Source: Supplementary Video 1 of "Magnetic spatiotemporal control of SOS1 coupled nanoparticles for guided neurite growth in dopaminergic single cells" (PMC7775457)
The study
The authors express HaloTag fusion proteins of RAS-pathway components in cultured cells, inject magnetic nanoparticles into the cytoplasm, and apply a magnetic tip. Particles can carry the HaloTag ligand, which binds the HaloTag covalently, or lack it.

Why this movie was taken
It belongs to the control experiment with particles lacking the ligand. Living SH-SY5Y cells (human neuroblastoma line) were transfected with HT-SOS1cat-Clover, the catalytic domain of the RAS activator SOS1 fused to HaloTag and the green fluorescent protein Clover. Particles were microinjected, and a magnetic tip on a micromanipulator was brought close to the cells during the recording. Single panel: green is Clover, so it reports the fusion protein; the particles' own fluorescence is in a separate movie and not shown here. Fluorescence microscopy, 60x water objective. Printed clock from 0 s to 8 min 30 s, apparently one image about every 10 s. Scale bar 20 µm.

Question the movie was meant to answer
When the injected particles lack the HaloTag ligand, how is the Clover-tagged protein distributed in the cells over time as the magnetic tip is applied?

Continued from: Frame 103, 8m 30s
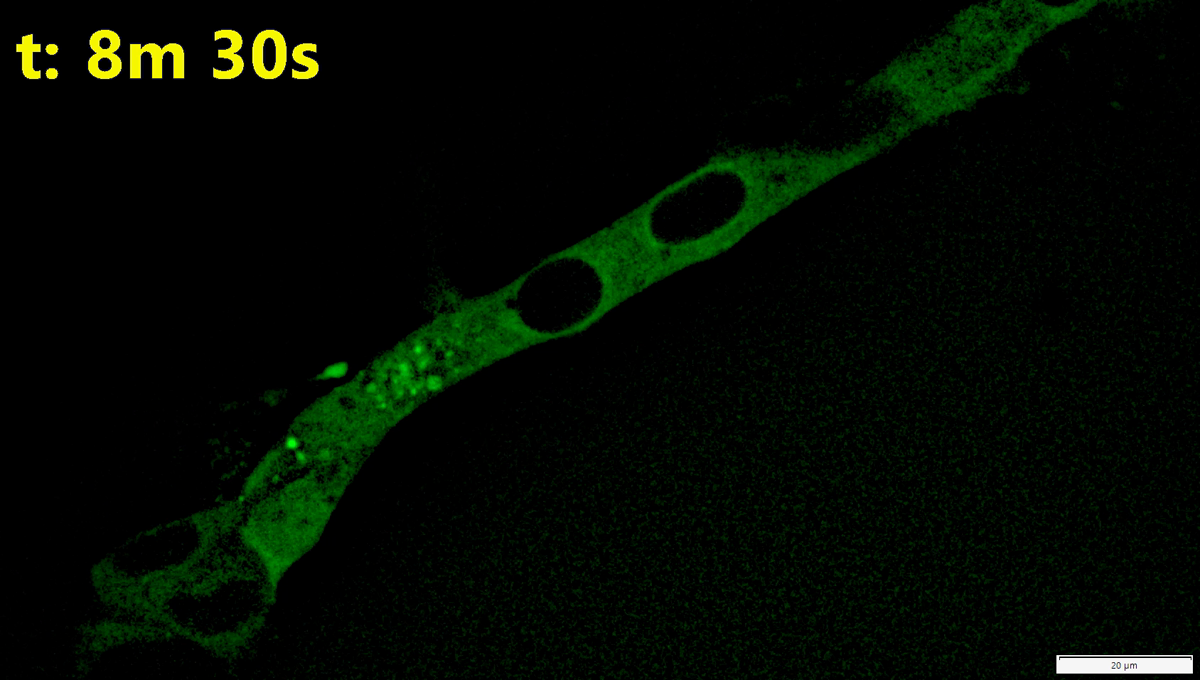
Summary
SOS1 activates RAS by promoting nucleotide exchange, so its access to membrane-bound RAS matters. The fragment here lacks the adaptor-binding tail and behaves as a soluble pool. From 0 s, HT-SOS1cat-Clover fills the cytoplasm of the neuroblastoma chain and does not visibly line the plasma membrane. It is excluded from the two mid-chain nuclei but fills two other nuclei at about the cytoplasmic level.

The magnetic tip itself is never visible here. A dark zone in the cell-free area, with specks moving together, suggests that it enters the field between 1 min 40 s and 1 min 50 s, steps in by about 17 µm near 3 min and 33 µm between 5 min 30 s and 5 min 40 s, and withdraws between 7 min and 7 min 10 s. The particles' own recording of these cells shows particles moving toward the facing flank from about 40 s, so the magnet probably acts before it comes into view. Throughout, that flank gains no rim or patch of fusion protein, the far flank is not depleted, and the mid-chain nuclei stay dark. The mid-chain bows about half a micrometre toward the tip and only partly returns. Cytoplasm and protein-filled nuclei dim by a similar third, which fits bleaching; the side process fades more, without clear retraction.

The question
HT-SOS1cat-Clover stays diffuse, with no visible magnet-driven accumulation: compare 0 s (baseline), 5 min 50 s (tip probably close), 7 min (end of the close hold) and 8 min 30 s (after withdrawal). In the two-nucleus stretch, the facing-to-far ratio of Clover stays between about 1.0 and 1.1. For the particles it rises from about 1.1 to over 4 and returns to about 1.1 by the end. So the particles were present in these cells, moved and relaxed, while the protein did not follow. This movie alone could not show that. In the paper's recording with ligand-bearing particles, in different cells, Clover gains a modest band on one flank of a cell and at a process end, which supports a need for the ligand. Tip position is inferred, weak enrichment could be missed, and replicate cells would be needed to attribute the difference firmly.

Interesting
First, the fusion protein fills some nuclei and is shut out of others in the same chain; I am confident of this, because the particles leave the same ovals empty, and a filled nucleus also occurs in the ligand recording. Slow leakage, a cleaved fragment, entry during mitosis or a damaged nuclear envelope could explain it. A blot for fragments, a nuclear-envelope marker and FRAP of the nuclear pool would separate these.

Second, bright puncta cluster between a filled and an empty nucleus. One begins as a ring and ends as a bright sphere a little over 2 µm across, and fewer separate puncta stand out by 8 min 30 s. Particles are not enriched in them at the start and later leave the area while the puncta remain, so they are probably not particle cargo. They could be aggregates, autophagic bodies or endolysosomes; Clover dims in acid, so strongly acidic lumens are less likely. Z-stacks, FRAP and LAMP1 or p62 markers, with uninjected controls, would test this.

Third, the mid-chain's small shift toward the tip, with a partial return of its facing edge after withdrawal, may be particles pulling on the cell. Confidence is moderate, because the end cells do not shift this way but the movement is only a few tenths of a micrometre. Uninjected cells under the same tip would test it.

Fourth, the two mid-chain nuclei share a continuous-looking stretch, and the particles form one unbroken band along both. This favours shared cytoplasm, from failed cytokinesis or fusion, over apposed cells, but only weakly. A membrane dye, or photobleaching one side and watching the other, would settle it.

